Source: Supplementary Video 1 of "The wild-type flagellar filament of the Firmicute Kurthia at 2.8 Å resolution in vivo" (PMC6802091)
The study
The authors use cryo-electron microscopy to examine the structure of flagellar filaments, the long helical filaments bacteria rotate to swim, on wild-type cells of Kurthia sp. strain 11kri321, a Gram-positive Firmicute.

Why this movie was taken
It is part of the motility testing of the strain, alongside a soft-agar assay and phase-contrast observation. Wild-type cells were regrown in nutrient broth to OD 0.5–0.6. A 2 µl drop was put in a PDMS mold, covered with an agarose microfluidic chip and a coverslip, and infused overnight with nutrient broth. After 12 hours the flow was stopped and the time lapse was recorded. It is a single greyscale light-microscope view (Nikon Eclipse Ti) without any fluorescent marker described; the exact contrast mode is not stated. Flagella are not labelled. Pictures were acquired at 1 frame per second; the file has 174 frames. No clock or scale bar is visible in the supplied frames. The dark band along the bottom is not identified in the paper.

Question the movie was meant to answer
Do wild-type Kurthia cells move in liquid medium once the flow is stopped, and if so, how?

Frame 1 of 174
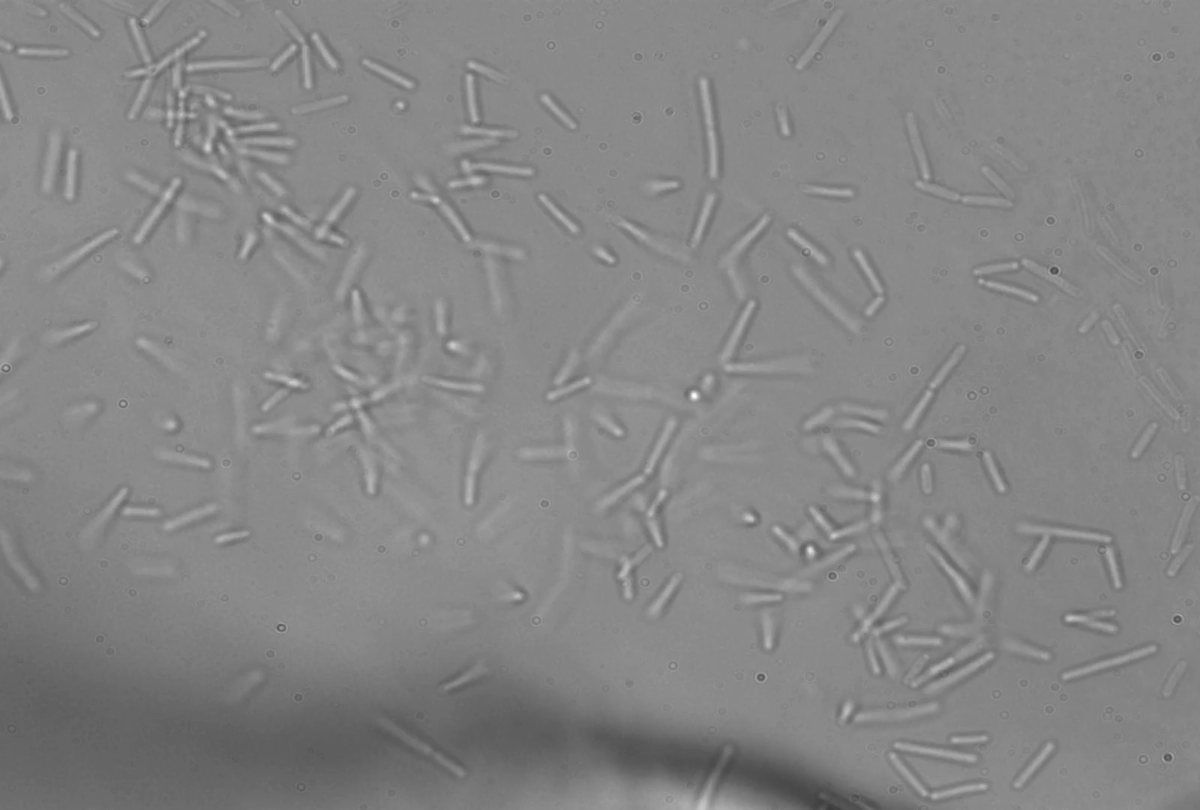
These are Kurthia cells, Gram-positive rods that divide across their long axis and often stay joined, so single rods, end-to-end pairs and short, bent chains lie side by side here. The V-shaped pairs suggest sister cells still hinged at the division site, although some could be separate cells touching by chance. In flagellated bacteria generally, ion flow across the membrane drives a rotary motor in the cell envelope, and the motor turns a helical flagellin filament that pushes against the liquid. At about 20 nm thick, those filaments cannot be seen here, so only movement of the cell bodies can report on them.

The population has had a night of fresh broth and is dense, with loose tangles of rods that probably reflect growth in place or cells settling together. The cells occupy a layer of liquid rather than one plane: many rods are sharp at one end and blurred at the other because they tilt in depth, and a few compact bright bodies may be rods seen nearly end-on.

With the flow stopped, the test is whether cells propel themselves. A single frame cannot show this. Leftover flow should carry neighbouring cells together. Swimming should carry a cell along its long axis in runs that hold a direction, whereas Brownian motion also moves rods this small visibly, but in short steps that keep changing direction.

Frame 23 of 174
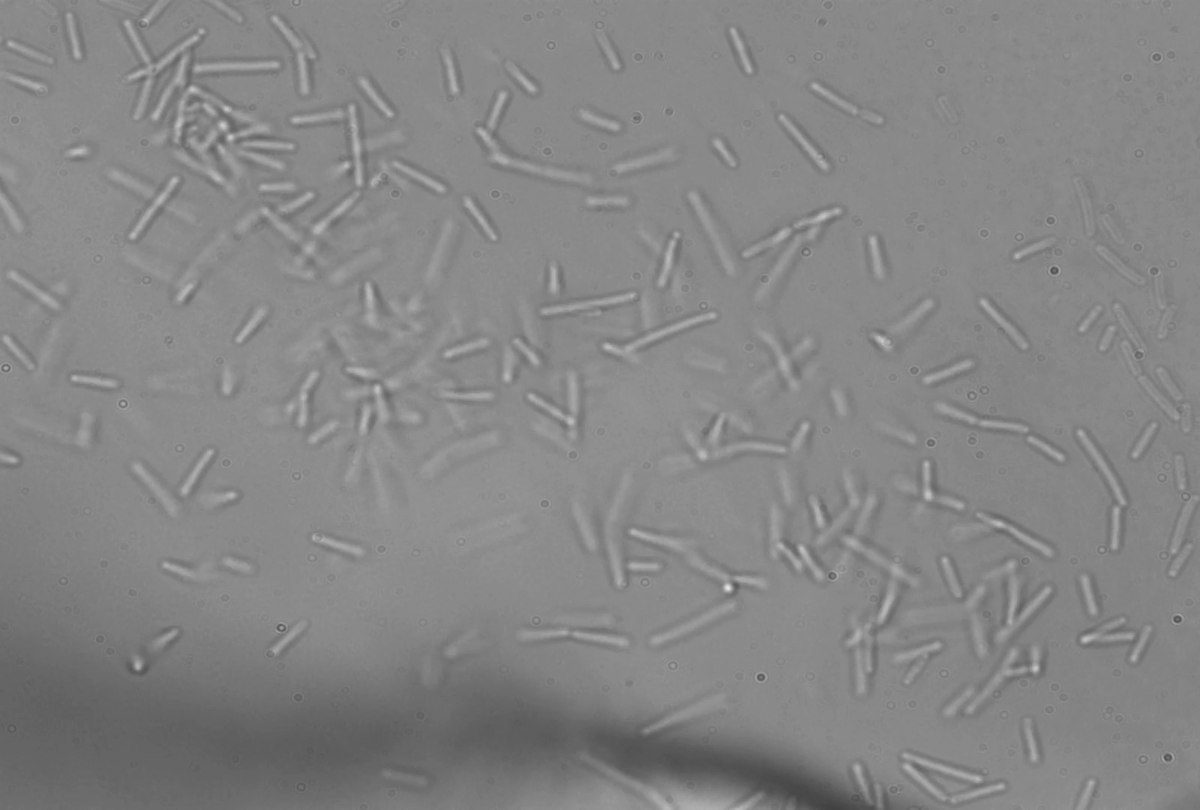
Many free Kurthia cells change place over these 22 seconds, but the way they move does not yet identify swimming. In the sparsest liquid, sharp rods and a two-cell chain can be followed from second to second: they usually step less than a body length, turn by tens of degrees and soon change direction. Such a random walk covers a couple of body lengths in this time and, with cells also moving in depth, can renew the whole arrangement. Passive Salmonella rods diffuse at about 0.3–0.6 µm²/s (PMC13693235), which is over a micrometre each second, so Brownian motion is a candidate alongside weak or often reorienting propulsion. In crowded liquid most rods cannot be matched; some may swim off, others leave focus. No shared shift appears, so leftover flow is not needed.

Other cells stay put, including the pale rods along one edge, which sharpen during the first 18 seconds, so focus explains part of their faintness. Beside them a two-cell chain keeps its place while its longer cell swings from nearly flat to nearly upright. Both tangles also keep their places while rods around them change, so they seem to be anchored clusters with other cells passing or joining briefly.

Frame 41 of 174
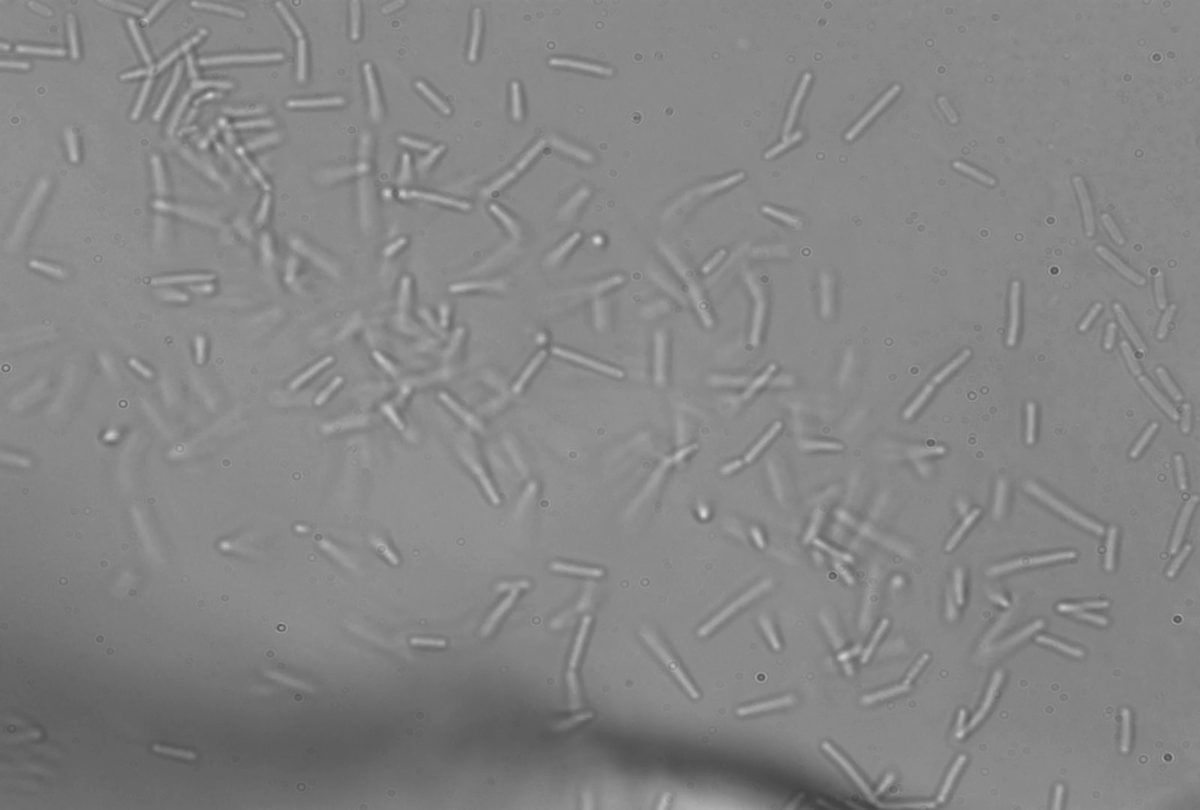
Free Kurthia cells keep relocating, with no sign of slowing about 40 seconds into the recording and no shared drift. A lone rod near the pale group can be followed for about eight seconds and wanders over some two body lengths, turning back on itself rather than running straight. Its movement could be Brownian or a swimmer that reorients often; many rods in crowded liquid still cannot be matched from second to second.

A second behaviour is clearer now: some cells move without travelling far. Near the pale, immobile rods, a two-cell chain stays in roughly the same area for the whole interval while its longer cell passes upright and then falls to a slant about 60° away. A nearby V-shaped pair shifts less than a cell length. Such cells are probably tethered or weakly attached, turned by their own flagella, by passing neighbours or by Brownian forces; the frames cannot separate these. The swinging fits a flexible, incompletely separated division joint.

The tangles persist but their outlying rods change, supporting anchored clusters with exchanging members. Compact bright bodies appear only briefly, consistent with rods tipping end-on as they move in depth.

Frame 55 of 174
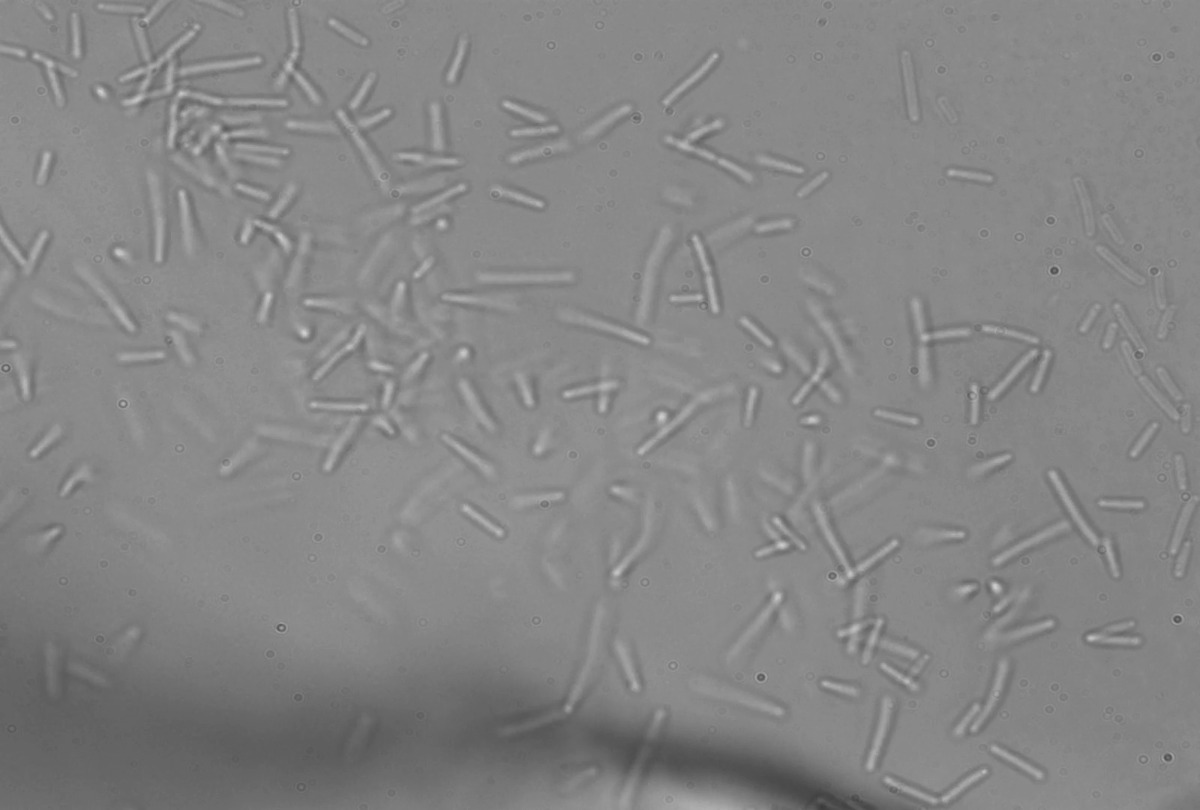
The Kurthia population still divides into travelling and held cells, and these 14 seconds say more about the held ones. The two-cell chain beside the immobile rods swings from slanted to steep, back to slanted, then steep again, while staying in the same neighbourhood. In other bacteria, a cell tethered by a rotating flagellum can sweep full circles. This chain appears only within a limited arc, which probably means restrained rocking on a loose attachment, though frames seconds apart could miss full turns. Flagella, passing neighbours and Brownian forces all remain possible drivers.

The nearby V-shaped pair also persists, so its cells are more likely hinged sisters than a chance contact. One rod in the central tangle barely moves while its neighbours are replaced, supporting an anchored core, and the upper tangle loses a trailing line of rods.

Elsewhere, free rods and chains are rearranged from one sampled moment to the next, with no common direction or obvious slowing. The cells therefore stay mobile nearly a minute into the recording, but this steady mixing alone does not tell swimming from diffusion.

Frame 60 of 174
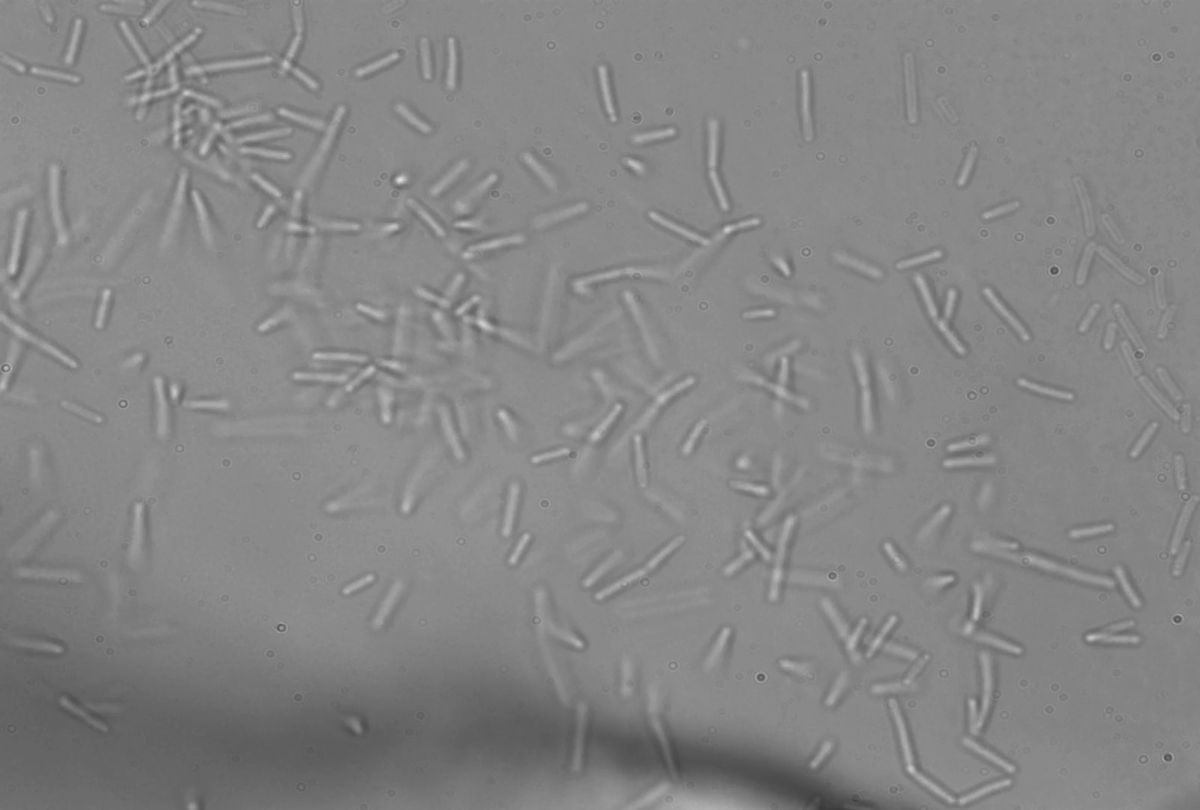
Several held Kurthia chains turn progressively over these five seconds, which makes driven turning a possibility but does not prove it. Beside the upper tangle, a long chain keeps one end nearly fixed, joined there to a shorter rod, while its free end sweeps the same way for about four seconds, covering roughly 60°, then stalls. In the open liquid between the tangles, what appears to be a single blurred chain turns about 90° in one sense with little travel. Brownian rotation falls steeply with rod length and has no preferred direction, so turning by such long bodies could reflect torque from flagella or neighbours, yet a few steps in one direction can also occur by chance.

The two-cell chain near the immobile rods swings its longer cell almost flat, close to its pose when recording began, while the shorter cell stays steep. Its division joint evidently bends through a wide arc.

The V-shaped pair and pale rods hold still, while free rods keep changing place without a common drift.

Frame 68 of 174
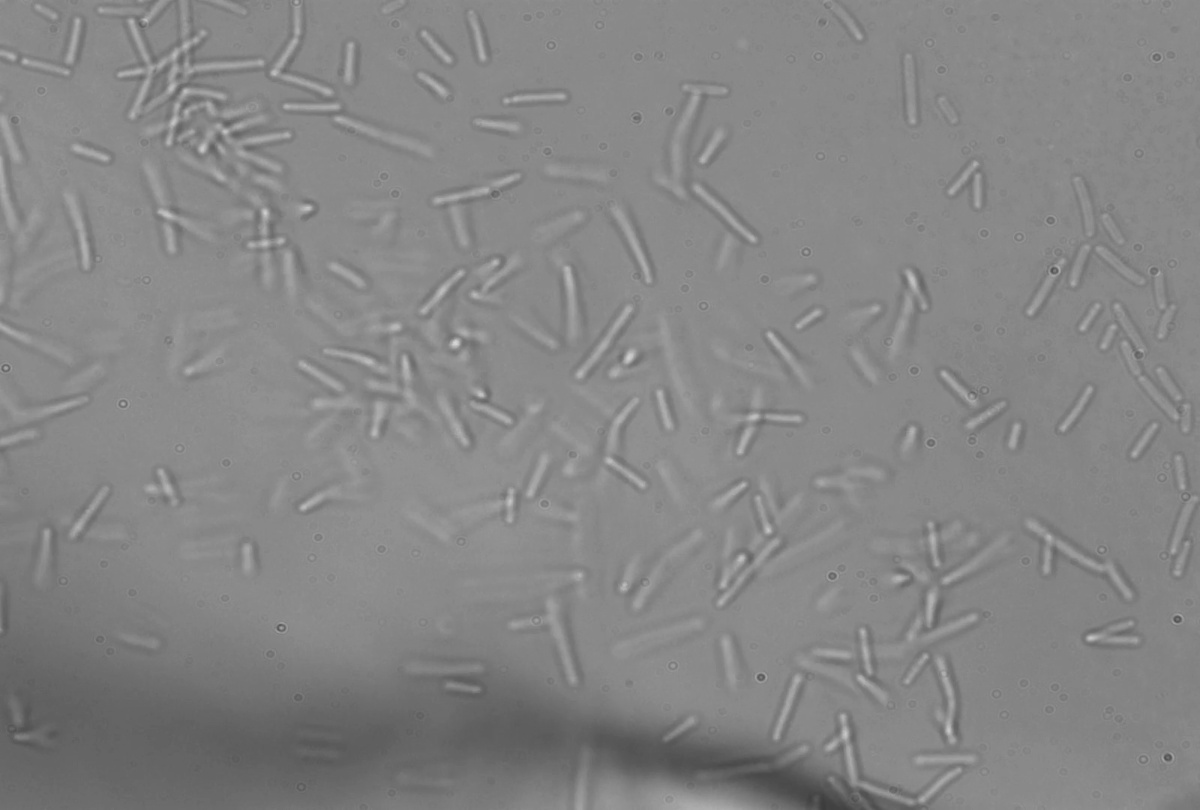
Held Kurthia cells move in both directions and sometimes together over these eight seconds. The long chain beside the upper tangle reverses its last sweep: its near end stays almost in place while its free end swings back roughly 90°, passing beyond where it started, fast for two or three seconds, slow for several, then further round. Turning one way and then back argues against a tether spun steadily by one motor. Brownian rocking, contact with neighbours or intermittent flagellar thrust would each fit.

In the central tangle, two side-by-side rods appear to tilt together from nearly flat to about 35° without leaving, then splay slightly. Moving as a pair suggests contact, and that this part of the cluster can pivot rather than being rigidly stuck.

The two-cell chain near the immobile rods also goes back and forth: its longer cell flattens, steepens, then flattens again, so rocking remains the better description. The V-shaped pair and pale rods do not move.

Free rods still change place each second without shared drift, so their mobility is undiminished as far as this sampling can show.

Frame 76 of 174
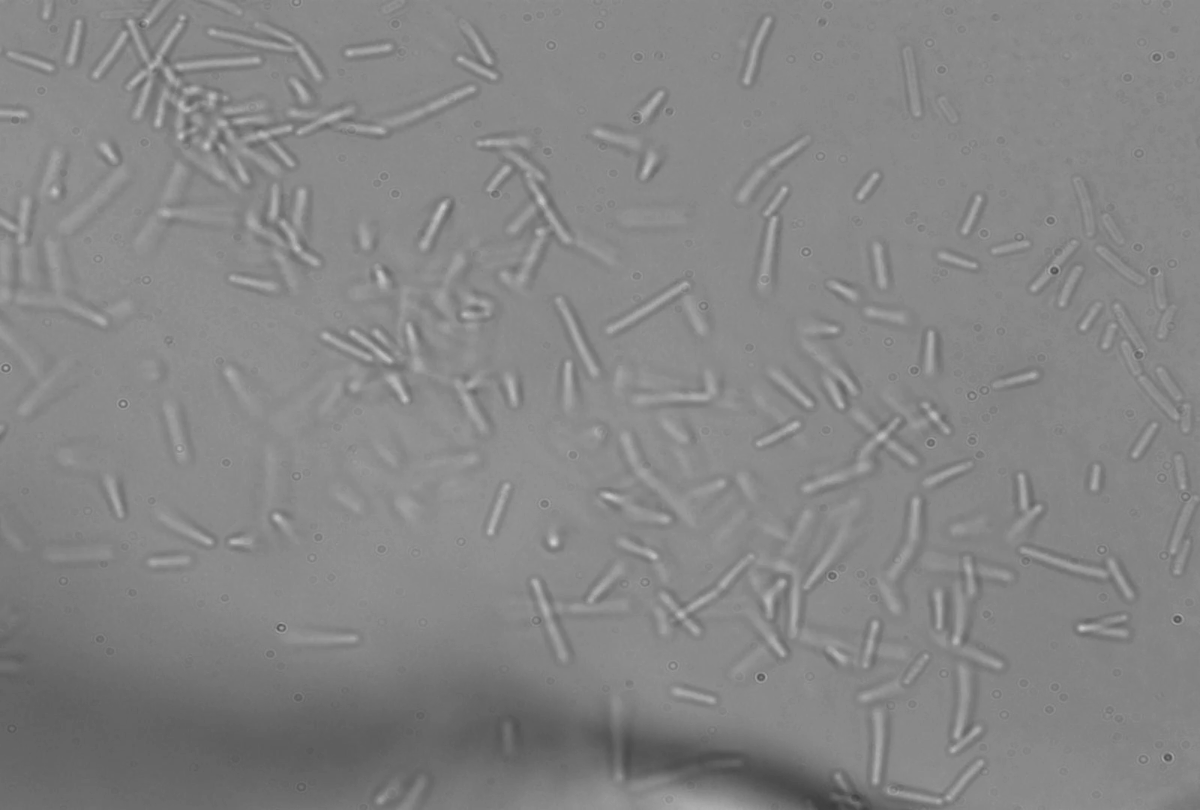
Kurthia cells pass between travelling and lingering states, and these eight seconds suggest some stays are only brief. In the open liquid beside the central tangle, a short rod lies against a longer one in an L. The longer rod is gone a second later, while the short rod stays within about a cell length and turns roughly 50° one way, mostly late. Such contacts are evidently temporary, and a lone short rod can turn that far by Brownian rotation, so no flagellar torque need be assumed.

Nearby, a long chain holds its place for about four seconds, then tilts and blurs. Above it, two rods meeting end to end pivot the same way by about 30°, probably as one hinged unit; their ends finally look separated, so they may only have been touching.

One rod in the central tangle barely moves as neighbours change. The chain beside the pale rods steepens, then flattens, still rocking. Free rods continue relocating without common drift.

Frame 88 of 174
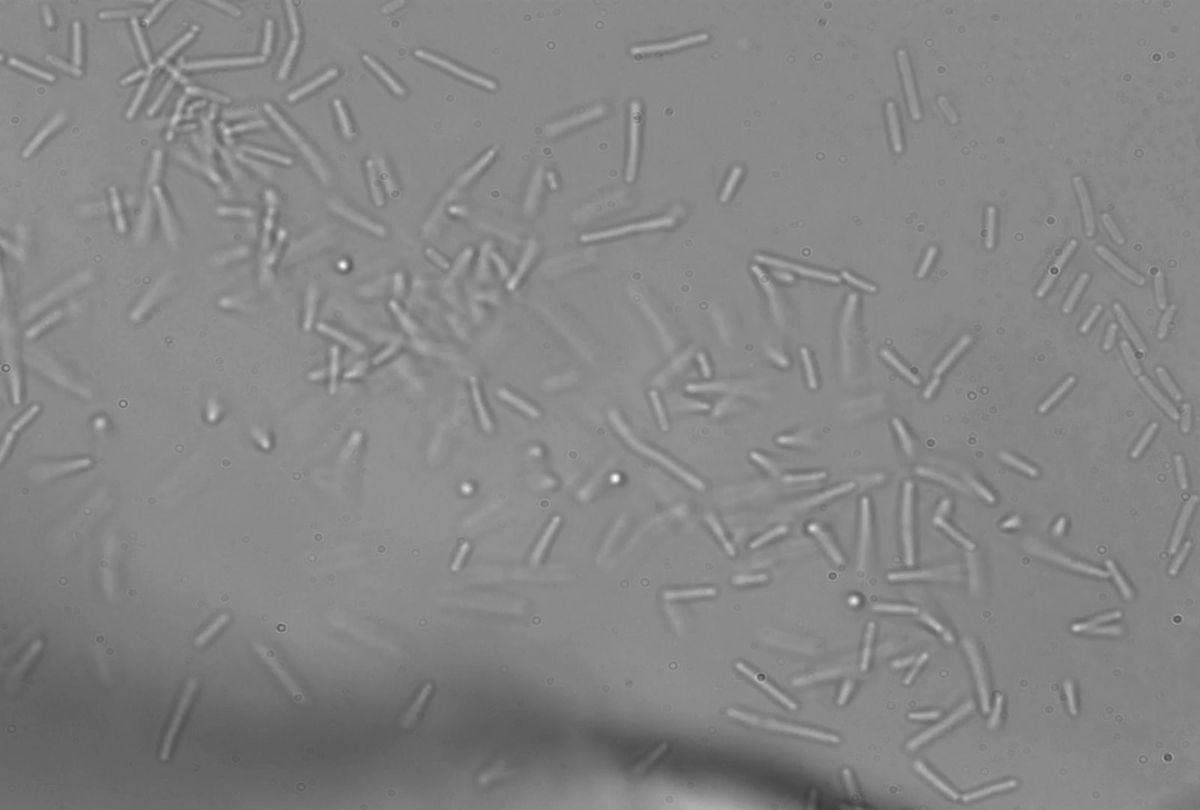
Held Kurthia chains keep being turned without being released, and one shows how differently its joints behave. Beside the dark band, two rods joined in an open V rotate together by about 30° within a single second, some four seconds in, turn further, then partly swing back. The angle between them stays near 120°, so their joint probably resists bending. A longer third rod lies at the far end of the V, probably as part of the same chain; it straightens until almost in line with the adjoining cell, then folds again, so that second joint is loose.

The chain near the pale rods bends as well: its longer cell swings past flat to the opposite slant, then returns. A long, bent chain in the open liquid flattens and later steepens again, which suggests a loose hold and forces acting from either side rather than one steadily turning motor.

More rods now appear as compact bright bodies, probably standing nearly end-on. One such body seems to linger for several seconds, so upright stays may outlast brief tipping, if it is one cell.

The pale rods and small V-shaped pair hold nearly still, while free cells keep relocating without common drift.

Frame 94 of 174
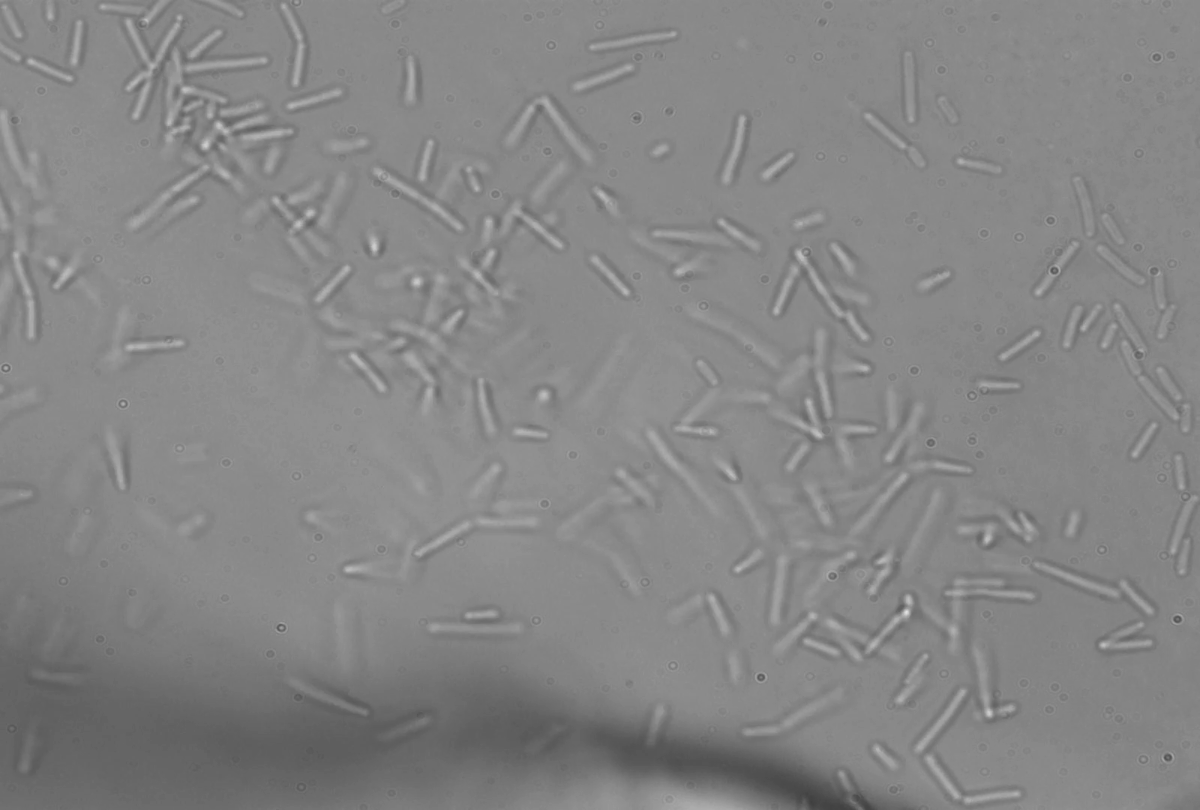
Held Kurthia chains keep turning, but now their anchorage also looks looser. In the open liquid between the tangles and the pale rods, a two-cell chain stays within about a cell length and steepens by roughly 40°, with its biggest step about midway. Its shorter cell follows it round, while another rod that meets its near end swings back and forth. Flagellar torque, contact with neighbours or Brownian forces could drive such uneven turning.

The small V-shaped pair near the pale rods, which had mostly held its place, shifts more than half a cell length in the last two seconds, so it is probably loosely held rather than fixed. The chain next to it still rocks. The open V beside the dark band turns a little and back but keeps its angle, supporting a stiff joint.

A compact body near the central tangle stays in almost the same spot for about four seconds and then blurs, which suggests one cell standing end-on while moving in depth. Free cells keep relocating without common drift.

